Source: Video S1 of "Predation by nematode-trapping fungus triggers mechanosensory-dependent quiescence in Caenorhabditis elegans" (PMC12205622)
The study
The authors place the nematode Caenorhabditis elegans on cultures of the predatory fungus Arthrobotrys oligospora, which catches worms with adhesive traps, and study the behaviour of the prey and the neurons and signals involved.

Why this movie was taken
It is part of the basic description of how a worm behaves after capture by the fungus. It shows one worm on a fungal lawn with hyphae and traps. The study uses adult hermaphrodites; the worm is presumably wild type (strain CGC1) and the fungus wild-type TWF154, but the video legend does not state the strains. In the paper's protocol the fungus is grown on low-nutrient agar and traps are induced beforehand by adding other worms overnight. Single panel, greyscale transmitted-light time-lapse; no fluorescent marker is shown. The printed clock (upper left; hours, minutes, seconds) runs from 0 to about 59 min 56 s. The frame interval is not stated; the number of distinct frames suggests about 8 s. Scale bar 250 µm.

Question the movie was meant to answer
How does the behaviour of a worm held by the fungal traps change, if at all, over about an hour?

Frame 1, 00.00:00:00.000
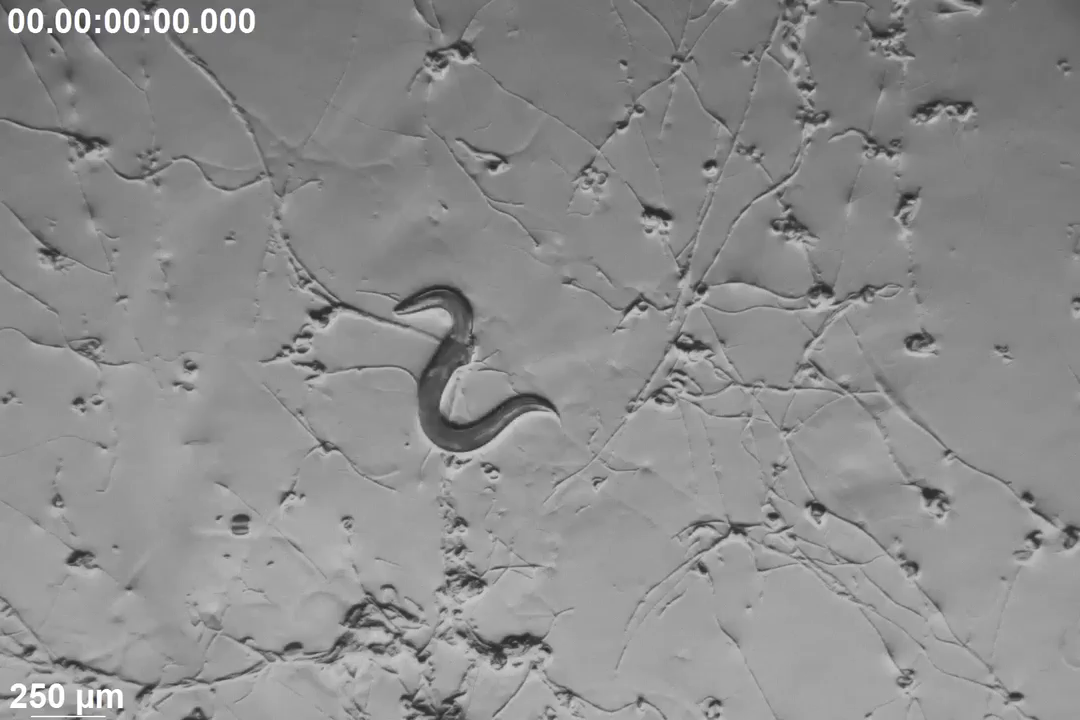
Two organisms meet here: an adult *C. elegans* and the hyphae of *Arthrobotrys oligospora*, a fungus that supplements scarce nitrogen by eating nematodes. Thin hyphae cross the low-nutrient agar and carry clusters of small looped structures, the adhesive traps, already built in response to earlier worms. In other work, these traps hold the cuticle with secreted adhesive material, then hyphae penetrate and digest the prey.

The worm moves by alternating contraction of dorsal and ventral body-wall muscles, driven by motor neurons and working against a pressurised body. Command interneurons select forward or backward movement, and harsh touch normally evokes escape. A stuck worm should therefore struggle at first. The experiment asks whether that effort persists or gives way to quiescence, which could come from active neural suppression, fatigue or fungal damage.

The worm, roughly 1.2 mm along its curve, holds a deep S-bend with a full, smooth outline, so its turgor appears intact. The finely drawn-out end is probably the tail, making the opposite end the head. Hyphae meet the body at several points, and a small structure abuts it about a third of the way back from the presumed head, where the outline is notched; this is the likely attachment site. One frame cannot show whether the worm is thrashing or already still.

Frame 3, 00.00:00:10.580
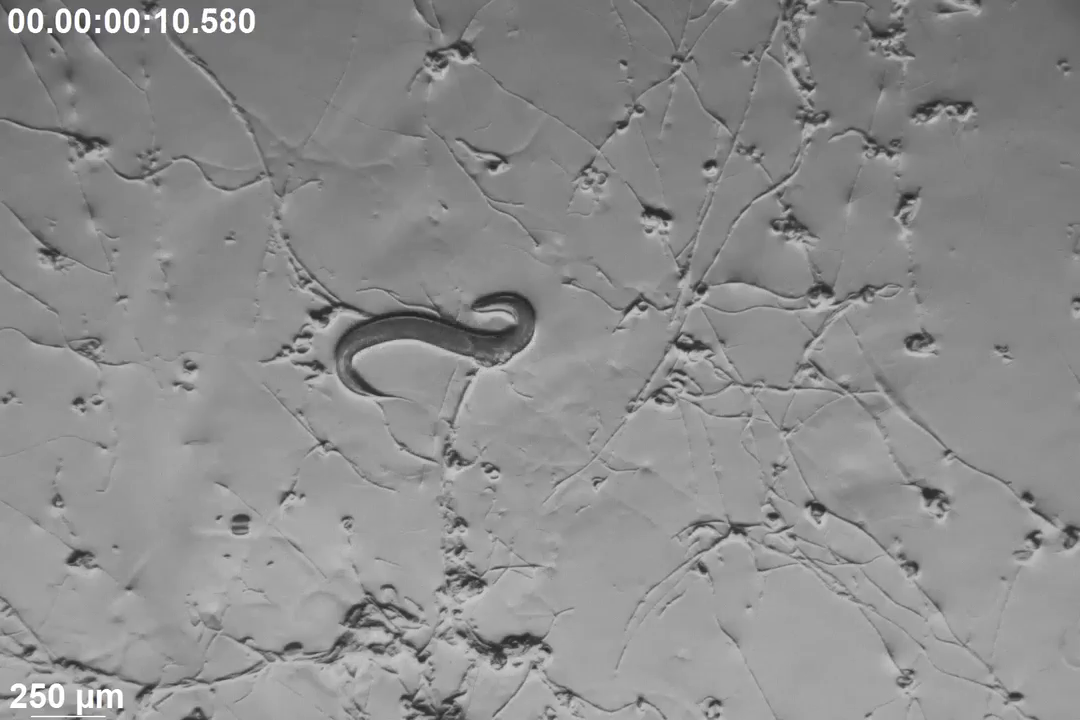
The worm is struggling against its tether: in about ten seconds it has swung its body around the suspected attachment site, so it was not already still at the start. The tail has swept roughly half a millimetre to the opposite side, and the head has curled into a tight hook. The body wall a third of the way back has shifted much less, still bearing the clump of material and now visibly joined to a hyphal strand, which strengthens the case that it is the anchor. The whip-like tail also supports the earlier head–tail assignment.

Such deep bends need working motor circuits and body-wall muscle, and the outline remains full. Touch and stretch at the anchor are probably driving escape commands, which the adhesion turns into pivoting instead of travel. A hypha that reached the worm's flank has been displaced, probably dragged by the body. Two frames cannot give the thrashing rate or distinguish forward from backward attempts.

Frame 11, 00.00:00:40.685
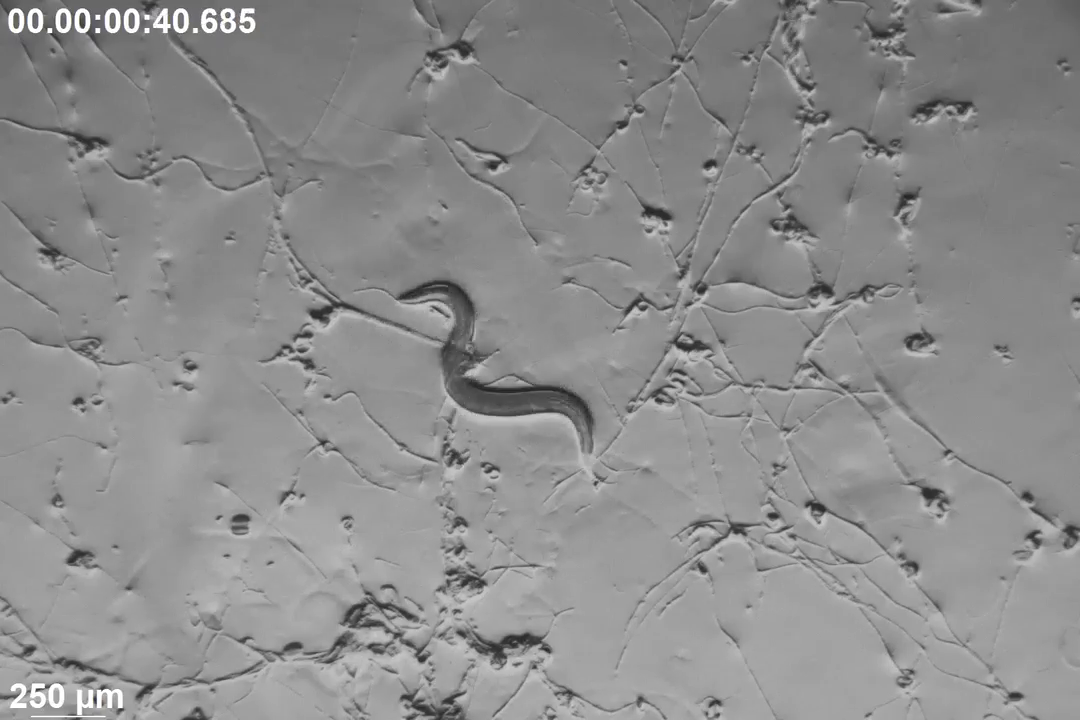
The worm is still struggling hard, and the fungus is holding it. Over these 30 seconds the worm goes from a tight hook to a fairly extended wave, then pivots almost end for end: the shorter head side now lies beyond the anchor, and the longer tail side reaches toward hyphae on the opposite flank. Bends remain on both sides of the anchor, so motor circuits and muscle still work along the whole body.

The pivot also shows what a second strand is doing. A straight hypha from the neighbouring trap cluster, which reached the worm at the start and was then hidden under the flank, now runs unbroken to the attachment site. It stays connected while the anchor shifts by roughly 100 µm, so it is probably a load-bearing tether, flexible enough to let the worm swing without releasing it. The body looks pinched or twisted there, perhaps from the pull, but this does not show penetration. Images ten seconds apart skip whole bending cycles, so they show continued effort but not its frequency or direction of travel.

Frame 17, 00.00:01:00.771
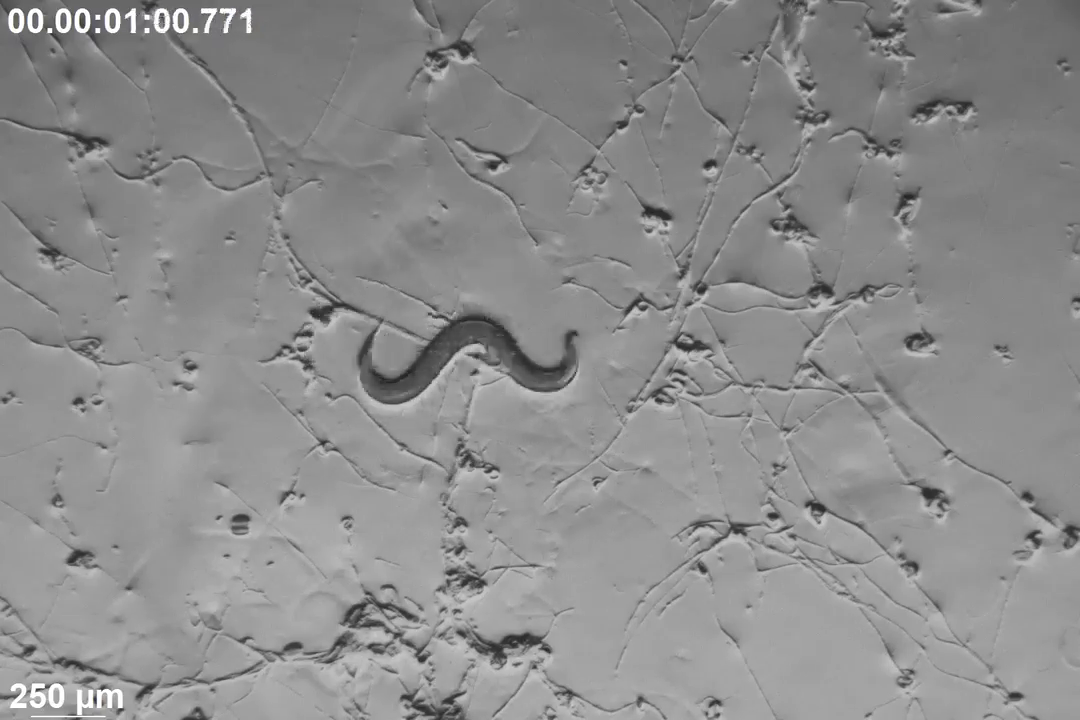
One minute in, the worm is still fighting its tethers with no sign of tiring, and the fungus still holds. Within ten seconds the worm throws its tail side right across the anchor to the trap cluster where the straight tether begins, while the head side flips to the opposite side. Ten seconds later it holds a deep W-shaped wave, so dorsal and ventral muscles are still contracting in opposition along the whole body.

The tail reaches that trap cluster but then moves away, so if it touched, the contact did not hold. Firm adhesion probably needs enough contact area or time, or a suitably placed loop.

The anchor has moved about another 100 µm. The hypha from the trap column beside the worm, which met the anchor at ten seconds, still reaches up to it. The worm is thus probably held there by two strands from different sides, which would share the load and let it swing without tearing loose. The full outline gives no evidence of digestion or paralysis.

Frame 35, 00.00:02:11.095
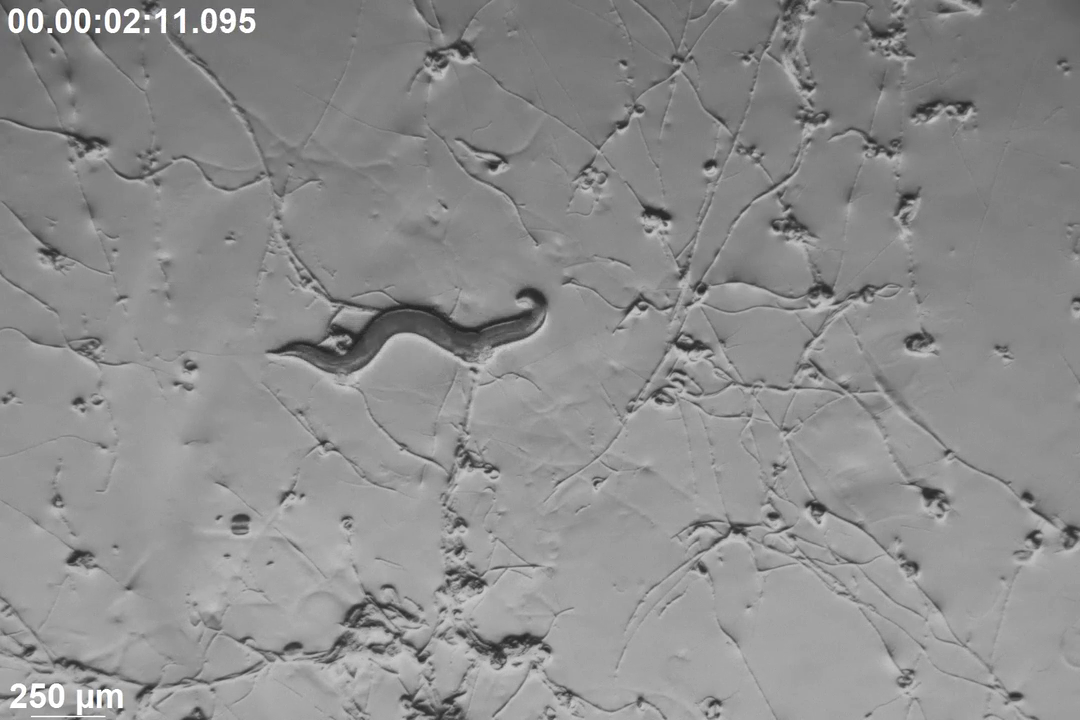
The fungus has probably gained a second hold, while the worm goes on fighting. The trap cluster that the tail earlier touched and left is now up against the worm's posterior flank. From about 1 min 30 s, loops there stay with the flank as it bends, and by 2 min 11 s they sit in its concave side, drawn away from their old position. Thrashing therefore probably helps the predator, by pressing fresh cuticle against more adhesive.

Held front and rear, the worm no longer turns end for end: its tail side stays by that cluster and its head on the far side of the first anchor. The head and tail still swing through deep, changing bends, so motor drive persists. The smaller sweep thus probably reflects restraint, not quiescence or fatigue.

Just ahead of the first anchor, the body narrows abruptly. This could be twisting or compression under load; it does not show that hyphae have entered.

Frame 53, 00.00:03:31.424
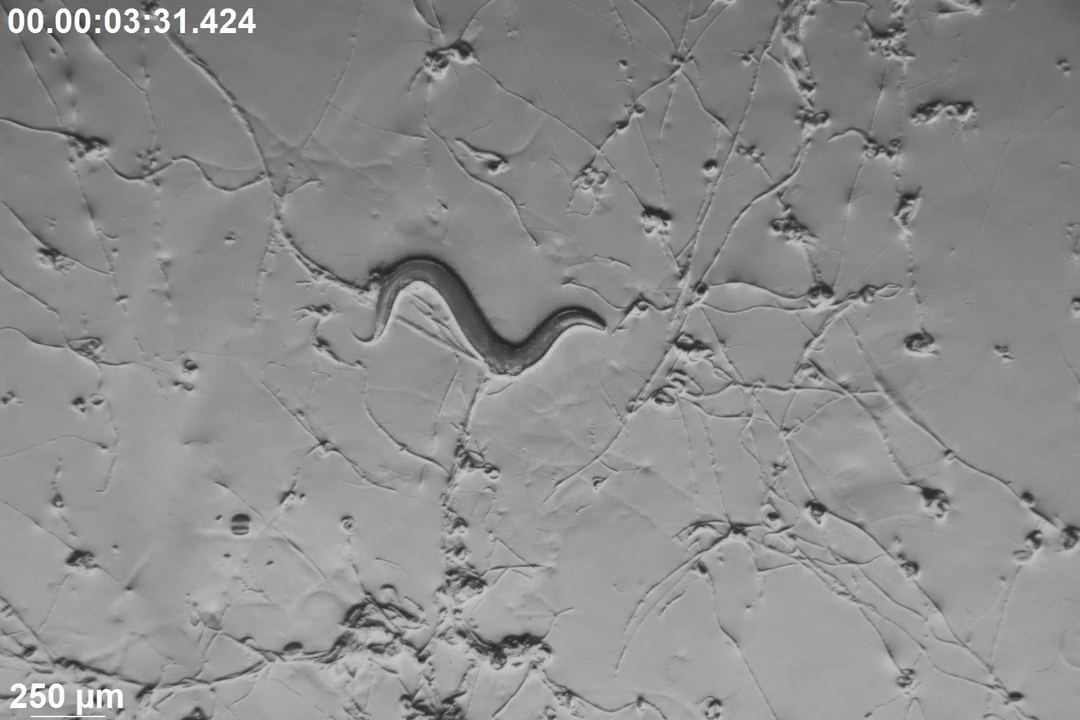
The two-point hold now looks more secure, and the worm is still spending its effort against it. At 2 min 11 s the rear loops sat inside a posterior bend. By 3 min 31 s the bend has reversed, yet fungal material still touches what appears to be the same flank, now on the outside of the curve. Adhesion explains that better than the worm merely resting against the trap, although some loops now lie free beside the tail, so not every contact lasted.

From about 3 min the midbody mostly keeps an arch between the two holds, with tether strands spanning beneath it, and flattens only when the head swings across. The head, meanwhile, extends, folds back along the body, hooks to the opposite side by 3 min 21 s and extends again, and the tail tip still moves. Motor drive therefore persists on both sides of the body; the steadier midbody is probably restraint.

The abrupt narrowing ahead of the first anchor has gone, which favours temporary twisting or compression over lasting damage.

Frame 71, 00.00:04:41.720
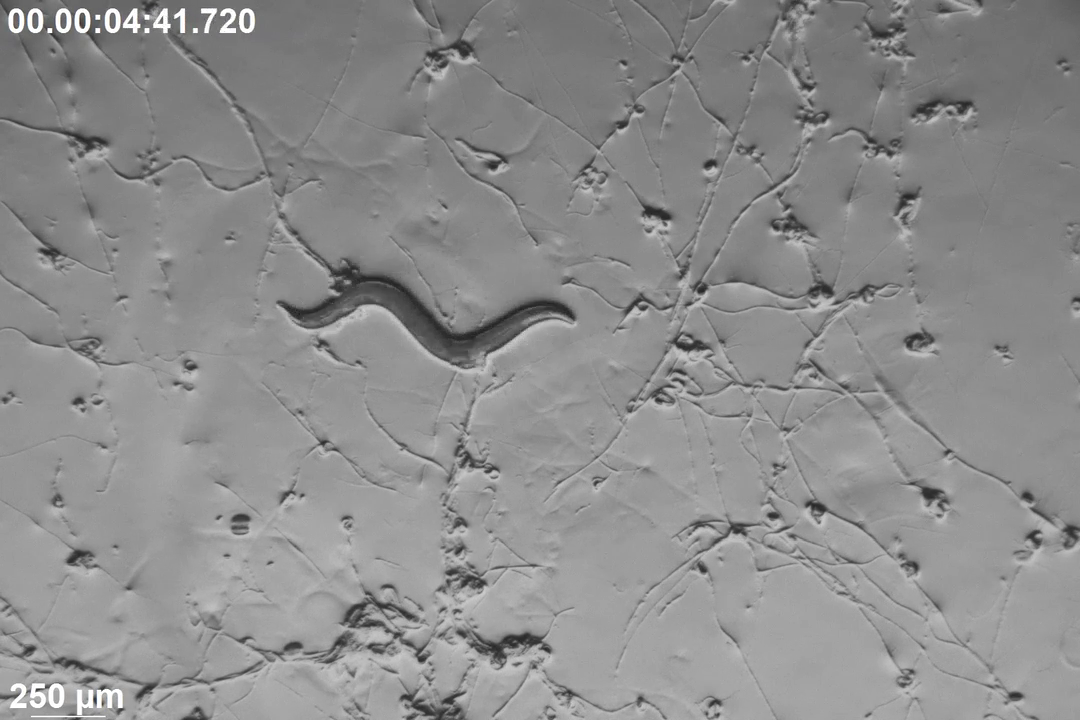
The worm is still thrashing along its whole length nearly five minutes in, with no sign yet of quiescence. Its midbody reverses its bend by 3 min 41 s, arches again ten seconds later, and goes through the same reversal at about 4 min and again at about 4½ min. Midbody muscles are thus strongly driven, within the limits the tethers set. The head folds back toward the first anchor, curls into a tight loop on the opposite side and folds back again, so muscles on both sides of the body still contract strongly.

The fungus loses neither hold. The rear loops stay against the posterior flank whether it curves inward or outward, strengthening the case for adhesion. The narrowing at the first anchor returns in some sharp bends and then disappears, as expected of reversible pinching or twisting under load. The more extended posture at 4 min 41 s may be just one phase of the struggle; a single frame cannot establish a pause.

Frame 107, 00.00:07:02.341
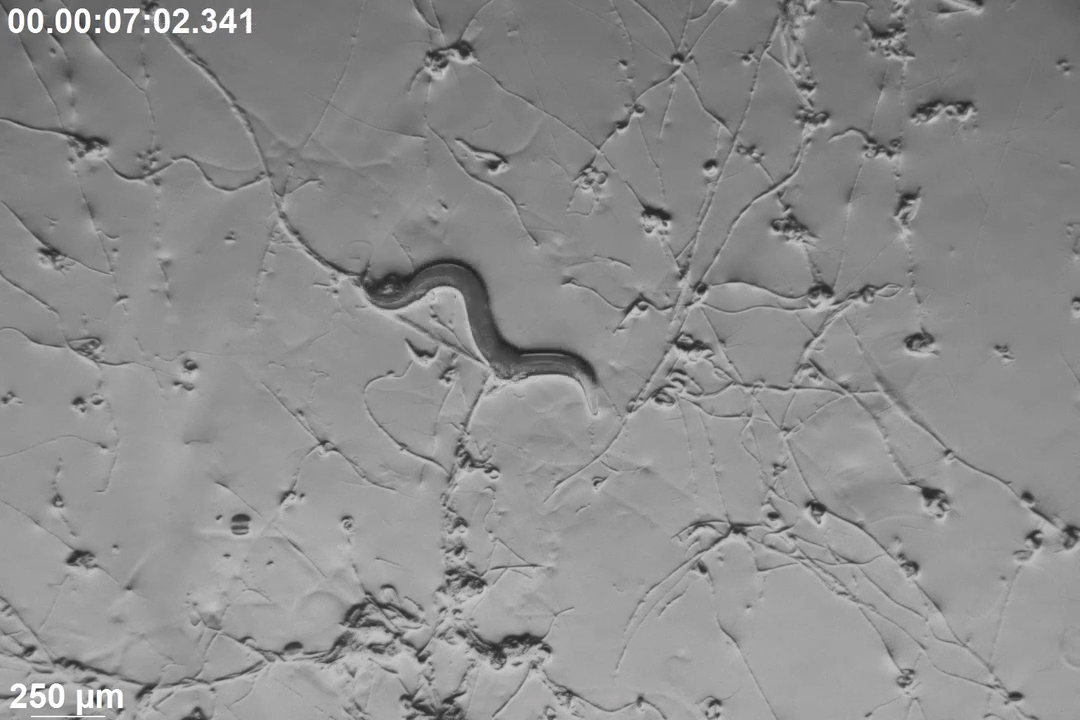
The worm is still struggling at seven minutes, and the fungus still grips it at two points. From about 5 min to 5 min 50 s the worm keeps a similar midbody arch and tail hook while its head swings. By 6 min 12 s it reverses the midbody into a broad U, then it throws its head to the opposite side and arches again. The steadier spell therefore did not mark the onset of lasting quiescence, though sparse samples could miss brief pauses.

The worm has dragged both holds roughly 100 µm headward, and the hypha behind the rear trap now reaches farther without visibly breaking. Straight strands between the holds are probably under tension, giving the muscles something to pull against without letting the worm crawl away.

The tail now lies curled against the rear loops and its tip is hard to see. It may be newly stuck or merely folded there. A loose loop cluster swept along by the body ends up free of it, so not every contact becomes a hold.

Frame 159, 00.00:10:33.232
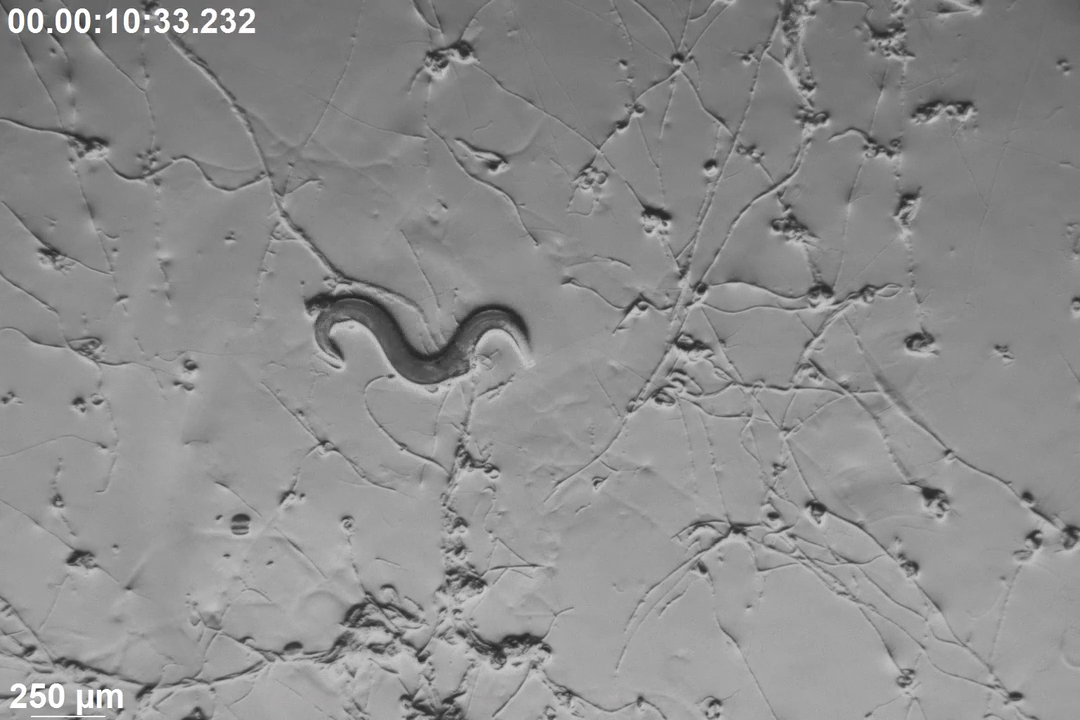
The worm is still struggling at ten and a half minutes, and the tethers limit where it can go without stopping its muscles. The midbody reverses its arch by 8 min 52 s, then bends back. The head reaches close to the trap column by 9 min 22 s, but ten seconds later it is folded tightly against the body, so any contact did not become a hold. The tail tip hooks to either side, so it was only folded near the rear loops at 7 min, not stuck there.

By 10 min 33 s the rear hold has shifted tailward by 200 µm or more, reversing the earlier headward drag, and strands lie along the opposite flank of the midbody. Most of that shift comes in the last twenty seconds, so the worm has probably swung across its tethers, using slack in flexible hyphae. Backward thrust or elastic recoil could explain the shift.

The notch at the first anchor sharpens in some bends and fades in others, still consistent with reversible loading. The worm changes posture in every ten-second step, so no lasting decline in effort is evident.

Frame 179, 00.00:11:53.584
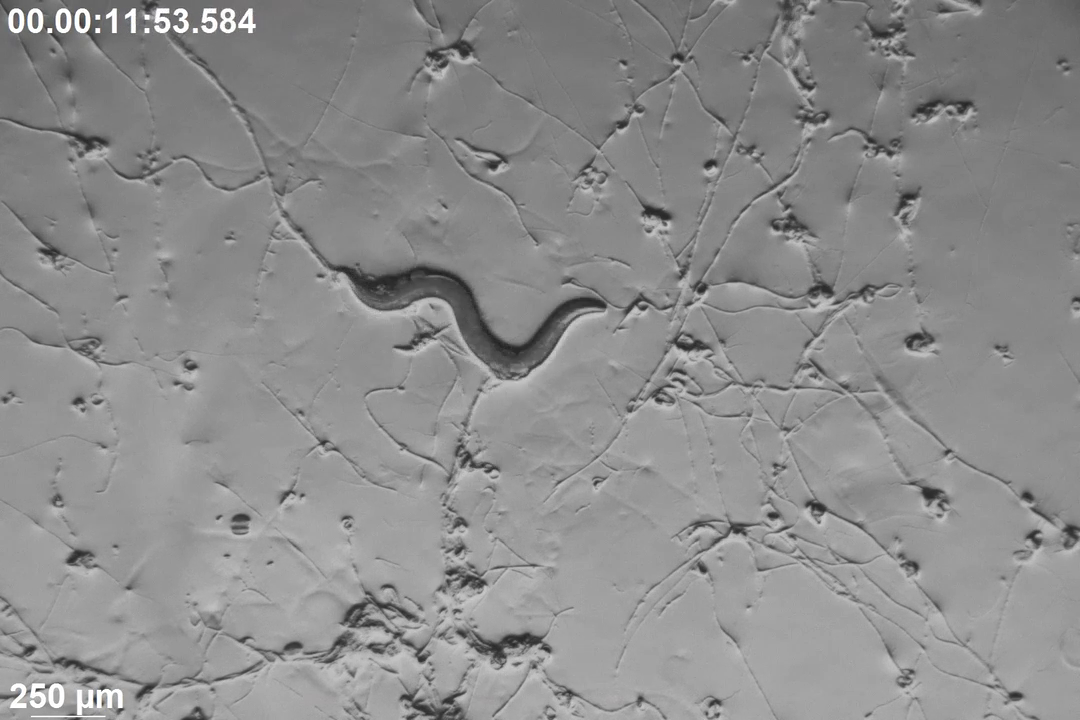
The worm is still fighting just before twelve minutes, and it has probably begun to lay eggs while doing so. By 11 min 33 s two smooth ovals, each about 50 µm long, lie against its flank a little behind mid-body, on the side away from the first anchor; ten seconds earlier that flank was bare. Size, shape and a position near the vulva fit embryos better than trap loops, though their release falls between frames.

In the same step the worm bends hard behind the head and brings its nose to the top of the trap column. The nose is still there ten seconds later, with the midbody thrown into a high arch, but by 11 min 53 s the head has swung free and points the opposite way. Nose-touch neurons may have triggered the withdrawal, but elastic recoil or ordinary thrashing would look the same. Adhesion probably depends on contact area and load, not touch alone.

The posterior loops stay with the same stretch of flank while being dragged roughly 200 µm headward, undoing the last tailward shift, which supports flexible tethers with slack. The anterior hold also persists. Strong bends and a full outline give no sign of quiescence or collapse.

